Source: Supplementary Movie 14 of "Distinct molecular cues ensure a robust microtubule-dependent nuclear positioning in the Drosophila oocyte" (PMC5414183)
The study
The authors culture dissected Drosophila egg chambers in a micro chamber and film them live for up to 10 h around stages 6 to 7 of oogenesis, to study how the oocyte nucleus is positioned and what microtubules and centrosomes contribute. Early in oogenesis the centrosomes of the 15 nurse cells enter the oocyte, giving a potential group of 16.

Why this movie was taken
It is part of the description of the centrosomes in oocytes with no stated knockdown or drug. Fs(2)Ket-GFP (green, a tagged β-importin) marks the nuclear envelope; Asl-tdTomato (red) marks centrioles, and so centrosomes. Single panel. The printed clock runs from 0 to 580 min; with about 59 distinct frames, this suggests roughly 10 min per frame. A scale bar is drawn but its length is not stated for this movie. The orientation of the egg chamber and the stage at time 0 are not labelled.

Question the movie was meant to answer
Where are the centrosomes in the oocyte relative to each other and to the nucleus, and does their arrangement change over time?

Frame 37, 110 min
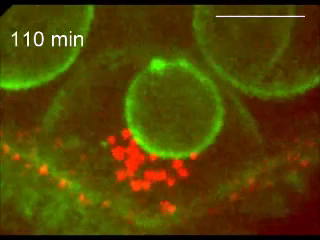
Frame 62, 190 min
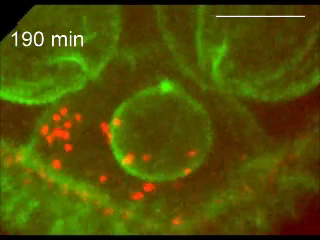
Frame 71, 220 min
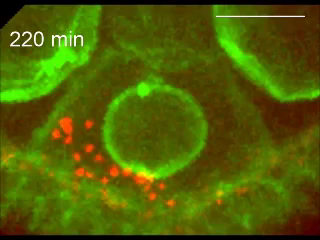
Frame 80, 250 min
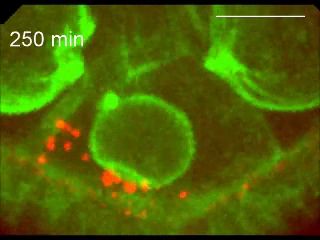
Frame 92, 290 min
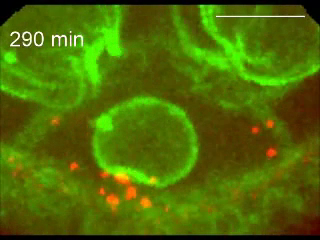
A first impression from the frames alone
Nuclear movement changes sign relative to centrosomes: away from a dense clump early, toward smaller detached groups later, one of which occupies the destination side first. Seen: at 110-160 min the nucleus is displaced away from the dense flank clump. Around 230-250 min it drifts toward the group at one anterior corner. Asl foci appear near the opposite corner at 280-290 min and persist as an arc or group through 310-370 min. From about 360 min the nucleus travels toward that side, arriving by 440 min. Inference: the system may switch from pushing by near centrosomes to pulling or guidance by distant cortical ones. Alternatively, both nucleus and centrosomes may follow a common cue or flow. A group that reaches the destination about an hour before the nucleus does would be a candidate predictor of which corner is chosen. Earlier work is said to favour pushing, so the approach toward centrosomes is the part left unexplained. This is one oocyte, and depth changes may control when the group becomes visible.

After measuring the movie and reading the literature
Scattered centrosomes do not foretell the nucleus's corner
In the one fly oocyte with scattered centrosomes that could be examined, the nucleus drifted to and fro before settling in one corner, and although a few centrosomes were seen in that corner first, an earlier and longer-watched group sat in the other corner, so the centrosomes did not foretell where the nucleus went.

The tests this claim most needs cannot be run here: more oocytes with scattered centrosomes, full 3D stacks, and ablation of a corner group. The test that could be run, whether centrosome position leads nuclear movement, came out against forecasting.

A fly oocyte inherits centrosomes that usually gather in a clump behind the nucleus and travel with it. In this one oocyte the clump comes apart. The first reader saw the nucleus leave the clump early, later approach detached groups, and suggested that a group arriving first at one corner predicts the destination.

The movements are real. Across the oocyte the nucleus goes right at 90-140 min, left at 140-280, right at 280-310, shows no clear movement until 350, and runs right until about 450. The return leftward starts earlier than the reader stated.

The corner swap is also seen. Left foci fall from seven to one or two around 270-290 min as right foci rise from none to three, then five to eight. The swap coincides with the reversal. The long run at 350-450 does follow the right group, but a left-corner group had been visible from about 170, so one of two groups was at the side finally chosen.

Over all 37 steps, movement is related to centroid offset at zero lag (rho 0.60, surrogate p 0.014). Further checks weaken this. At a one-hour lead rho is 0.23 or 0.17, neither significant. During the true migration it is 0.26 or 0.04. Realistic error in corner placement lowers the overall value to about 0.3. Against my own reading, all nine sizeable steps in 140-280 and all three in 280-310 go toward the centroid. In 280-310 the nucleus also moves away from the indenting clump, so push and pull are inseparable there.

Depth matters: detected Asl area collapses at 280 and dips at 370, and only in-plane rotation and translation were corrected. A half-turn is excluded by landmarks that stay left; a partial roll is not.

The compact-cluster movie shows motion away from the centrosome in 15 of 19 steps. No second scattered oocyte was available.

Fig. 4d prints this oocyte with the right-corner arc ahead of the nucleus, while the schematic leaves it out. A 2024 review reports oscillation of the centred nucleus before migration. I take that, with shifting centrosomes, as the most likely account, though the swing looks larger than the premigration cloud in Fig. 1c. What remains is a description of one oocyte; cause is untested.

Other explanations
1. Viewpoint change (focal drift or partial roll) causes the corner swap and part of the nuclear shift (about 20%). For: swap within 20-30 min, red-area dip at 280, bright Ketel-positive body shifting within the nuclear outline, blurred spot; only z-axis rotation and translation were corrected. Against: that body and the posterior-left clump stay on the left, excluding a half-turn; green sharpness steady at 7.9-8.4 over 260-300.
2. Pushing by the near clump or nuclear-envelope microtubules throughout (about 15%). For: 90-140 and 280-310 are away from the clump, which indents the nucleus before and in the second; movie 13; ablations (a check and Supplementary Fig. 2J, a check: 14 of 14 nuclei shift posteriorly after posterior cuts). Against: 140-280 goes toward the clump side; the paper finds indentation does not predict direction (Fig. 1e,f).
3. Switch from pushing to pulling or guidance by corner groups (about 7%). For: 9/9 and 3/3 steps in 140-310. Against: 1 of 2 groups in the right corner, no lead, no relation in 350-460, and nuclei still migrate after centrosome depletion.
4. A shared cue or flow moves both (about 8%). For: near-zero lag. Against: no flow measured; relation absent after 280.

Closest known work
PMC5414183 (source, opened): same oocyte; scattering reported and the approach to the right group visible in Fig. 4d; no analysis of nuclear direction against distant groups.
PMC10814754 (2024 review, opened), nearest: centred nucleus oscillates before migration under opposing microtubule forces; clustering of dispersed centrosomes precedes centring and migration. Same: oscillation, dispersed and clustered states. Different: here a clump scatters and the nucleus still migrates. What is left as new is only a description of when corner groups are seen relative to nuclear reversals in one oocyte.
PMC8241486 (opened at keyword passages only): centrosome transport into the oocyte; passages do not address nuclear direction.
The primary centrosome-clustering paper and Zhao et al. 2012 were searched for and not found, so they are known here only second-hand.

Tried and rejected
Spot counting under-counts dense clumps (5 at 90 min); red area used for the time course. Half-turn mirror swap rejected by landmarks. One-hour lead tested and not found. Near-centrosome balance alone: rho 0.22, p 0.19. Circular-shift p of 0.000 rests on few possible shifts and is not relied on. Concern that offset and step share the nuclear position: centroid alone still gives 0.54, so that is not the whole effect. Periods were chosen after seeing the track, so their step counts overstate the evidence.

